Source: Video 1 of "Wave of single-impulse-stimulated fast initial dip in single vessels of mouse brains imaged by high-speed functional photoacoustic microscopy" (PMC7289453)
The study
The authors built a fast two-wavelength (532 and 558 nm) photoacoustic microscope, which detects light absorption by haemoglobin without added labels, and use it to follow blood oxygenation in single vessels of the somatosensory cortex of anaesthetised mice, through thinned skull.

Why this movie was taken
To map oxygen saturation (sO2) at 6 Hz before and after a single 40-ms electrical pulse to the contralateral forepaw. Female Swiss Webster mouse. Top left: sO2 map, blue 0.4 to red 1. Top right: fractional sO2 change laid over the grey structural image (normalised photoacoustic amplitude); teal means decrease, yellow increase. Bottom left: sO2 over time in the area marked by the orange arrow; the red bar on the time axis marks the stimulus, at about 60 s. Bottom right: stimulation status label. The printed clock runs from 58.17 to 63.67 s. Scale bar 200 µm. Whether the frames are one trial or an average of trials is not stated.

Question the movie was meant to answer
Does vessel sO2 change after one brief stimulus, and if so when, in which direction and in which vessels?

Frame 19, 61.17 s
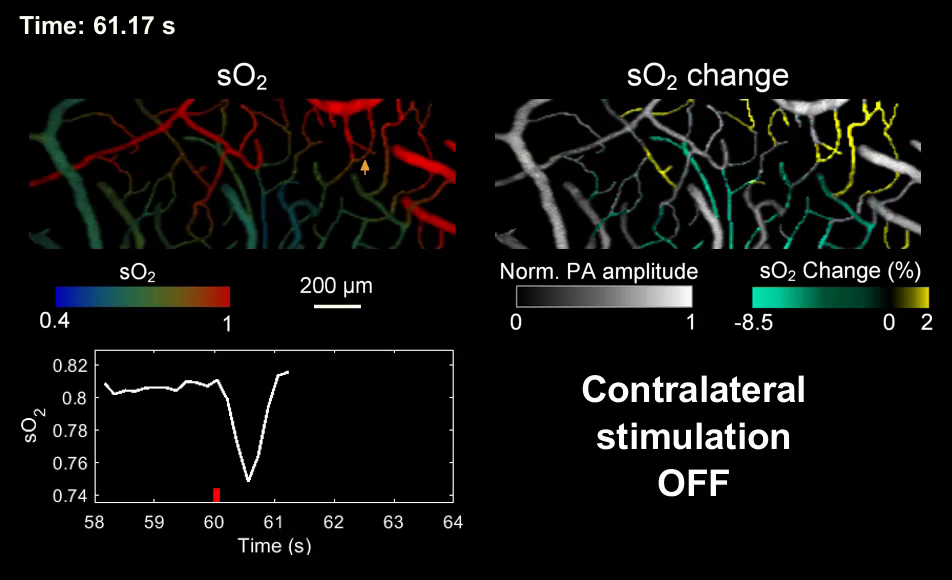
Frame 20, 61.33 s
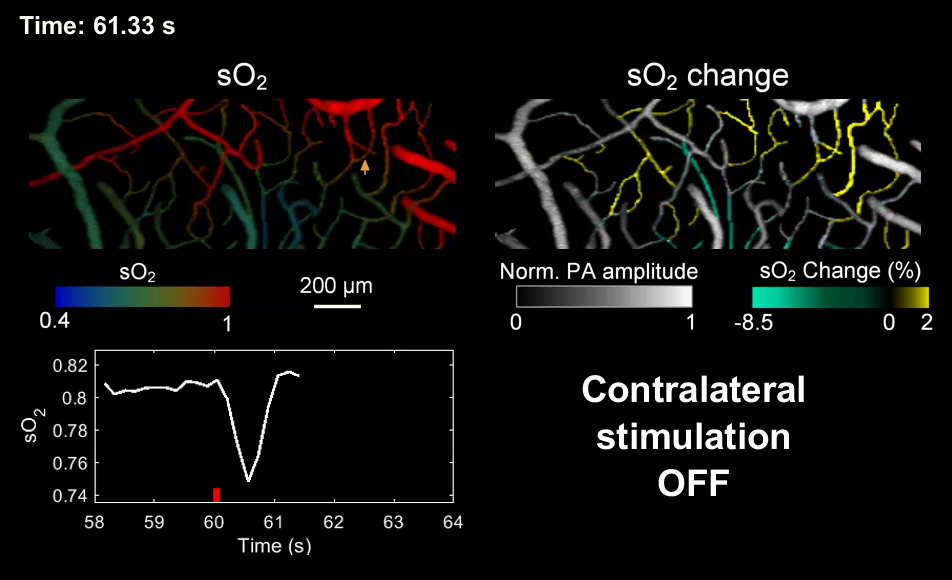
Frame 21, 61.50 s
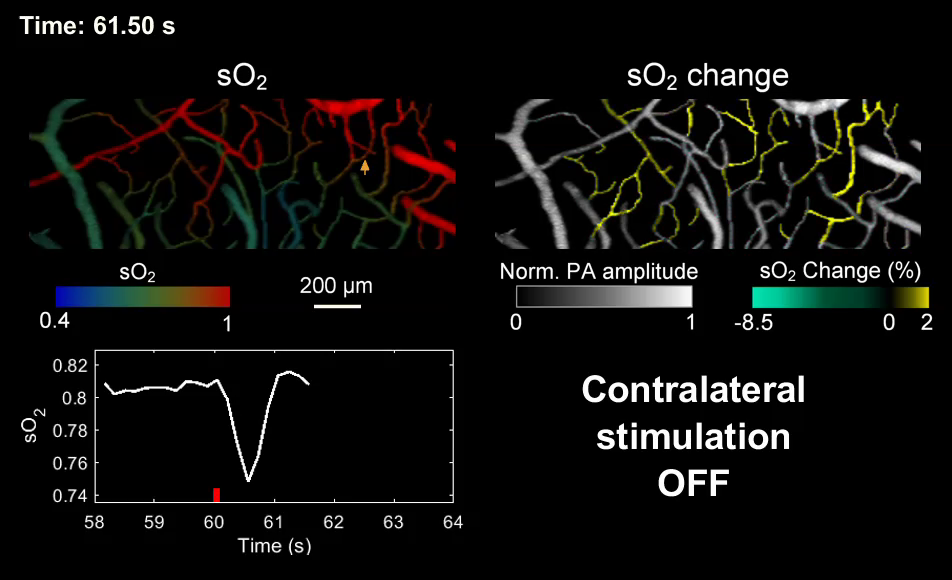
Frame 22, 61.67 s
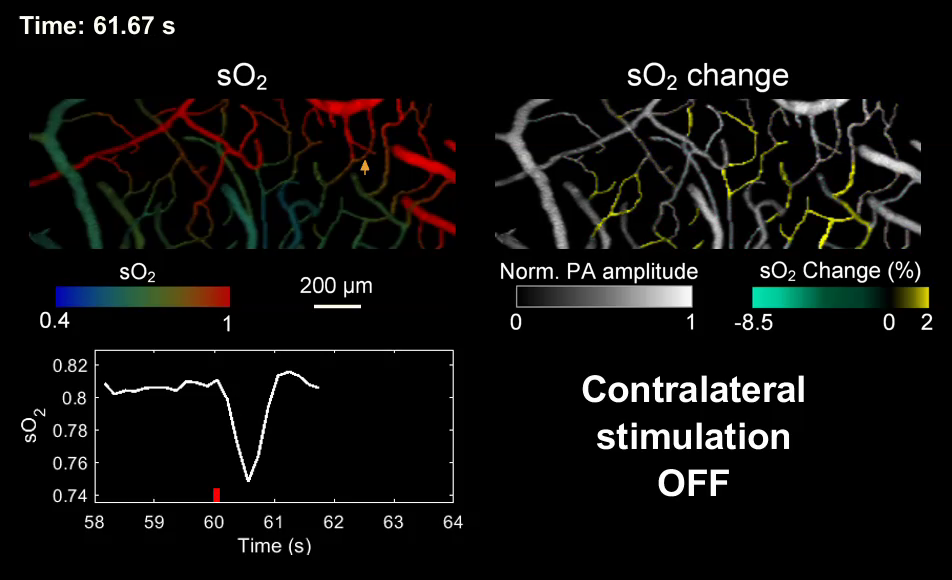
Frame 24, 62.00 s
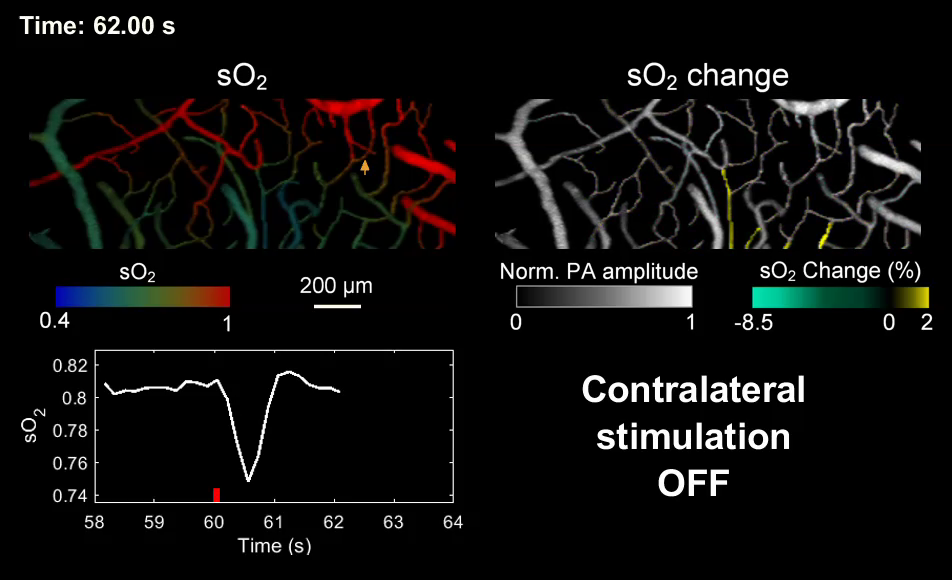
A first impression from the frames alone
The oxygen surplus travels as a bounded bolus and could serve as a built-in tracer of microvascular transit. Seen: the gain has both a leading and a trailing edge. It appears in better-saturated branches at 61.17 s, extends down the branch past the marked site by 61.33 s, reaches collecting vessels at 61.67 s and is last in the drainage branch at 62.00 to 62.17 s. One vessel is neutral upstream while still raised downstream. Inference: judged against the scale bar, the leading edge advances a few hundred micrometres per one or two samples, so on the order of 1 mm/s, which is plausible for blood in small vessels. If it is carried by blood, one brief pulse labels transit without any injected dye.

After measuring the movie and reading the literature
Post-stimulus oxygen surplus reaches draining vessels later
After one forepaw pulse, the small oxygen surplus that follows the dip appears first in well-oxygenated branches and about 0.7 s later in draining vessels, as the authors already report; both edges visibly move along only 4 of 27 measurable vessel segments, so its use as a tracer of blood transit is untested.

The needed tests come first: red-cell velocity, flow direction, unthresholded saturation and a second field are not available, so cause and tracer value remain untested. What can be checked is the pattern itself.

Blood loses oxygen as it passes from arterioles to venules. After one 40-ms forepaw pulse, saturation dips and then briefly exceeds rest. Gain pixels appear only at frames 19 to 25. Their order follows resting saturation (rho -0.84), from a median of 0.97 in the earliest vessels to 0.64 in the last, at every colour cut-off tried, and image height, the slow scan axis, adds little. The named vessels behave as the reader wrote: at frame 22 one is neutral upstream and still raised downstream, and the drainage trunk is last.

Movement inside single segments is far less general. Of 27 segments with gain at both ends and a clear saturation gradient, the leading edge comes later at the low-saturation end in 7, in the same frame in 18 and earlier in 2; the trailing edge is later in 9, the same in 17 and earlier in 1. Both edges move downstream in 4 of 27. The wave is therefore clear between vessels, but seldom resolved within one at 6 Hz.

Mechanism is open. Dip onset is in one frame for 4068 of 4238 pixels, and lags grow from dip to gain. In Video 2, total haemoglobin peaks within one frame of saturation in 39,144 of 39,193 pixels, so a blood-volume response shares the timing. A transport model with simultaneous rises in consumption and flow gives a delayed downstream gain without any travelling input, at an apparent speed 1.4 to 2.9 times blood speed. But this model makes the gain grow downstream, whereas the displayed gain stays level. A model with a surplus loaded at the inlet keeps it level, moves it at blood speed and also lets the dip run ahead. Against that, arterioles show no significant overshoot. I favour transport with the surplus made along the way, at about even odds, with a carried bolus at about 28% and staggered local responses at 18%.

The phenomenon is in the source paper: its abstract describes the overshoot as a wave across microvascular compartments, and Fig. 5c shows the stagger at 1 kHz in five mice. Oxygenation transients as perfusion tracers are known from MRI, and later photoacoustic work invokes finite transit time and venous drainage of excess oxygen. What is left is an untested methodological suggestion.

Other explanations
(a) Discrete surplus made upstream (arteriole end or first capillaries) and then carried, the reader's reading (about 28%). For: both edges move in 4 of 27 segments; level gain downstream, as in the inlet-surplus model (2.2 to 2.7%); in that model gain speed equals blood speed (0.95-1.0). Against: 18 of 27 leading edges and 17 of 27 trailing edges show no shift; arterioles have no significant overshoot, so the surplus would have to be born in capillaries; HbT rises with the same timing.
(b) Staggered local responses or sequential dilation, little blood carriage (about 18%). For: HbT peak is staggered like sO2; HbT onset is mapped vessel by vessel in Fig. 2f; most segments switch as a unit. Against: edge shifts inside some segments, 7 down against 2 up for leading, 9 against 1 for trailing.
(c) Threshold or raster artefact as whole cause (about 4%). For: the thick green branch never turns yellow in Video 1 though Video 2 marks its sO2 peak at 1.83 s; a frame takes up to 167 ms with the vertical axis slow (inferred from Table S1). Against: order stable over cut-offs; height adds 0.14; 1-kHz line scans show the stagger.

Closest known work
Nearest: PMC7289453, the source (opened): same overshoot wave across compartments, reported and plotted. Left as new: only per-segment edge counts and the unproven tracer idea.
PMC13490390 (opened in passages): photoacoustic and two-photon imaging of single red cells; excess oxygen drains through venules and flow speed changes precede sO2 and haemoglobin changes, attributed to compliance, finite transit time and diffusion-limited exchange. Same mechanism; differs in measuring flow directly, in awake mice; no moving edge in the passages read.
PMC10213962 (opened in passages): transient hypoxia-induced deoxyhaemoglobin as an endogenous MRI perfusion and transit tracer in people. Same tracer idea; differs in being imposed, systemic and whole-brain.
PMC11079274 (not opened, abstract): same tracer in tumour patients.
PMC9110749 (opened in passages): same 532/558-nm method, but its waves are spreading depolarisation at mm/min.

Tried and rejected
Unthresholded sO2 by hue inversion of the left map: dip recovered, overshoot lost, not used. Raster as whole cause: partial correlation with height 0.14. Colour cut-off as whole cause: order kept at four cut-offs. Withdrawn from my first draft: that a dip faster than the gain argues against a bolus; a model with a true inlet surplus plus a dip reproduces it. Also narrowed: a model without a travelling input gives apparent gain speed 1.4-2.9 times blood speed, but a model with an inlet surplus gives 0.95-1.0, so the bias depends on where the surplus is made. One script failed on a syntax error. Ten searches returned no paper using a stimulus-evoked overshoot as a transit tracer; this covers only PubMed Central titles and abstracts.

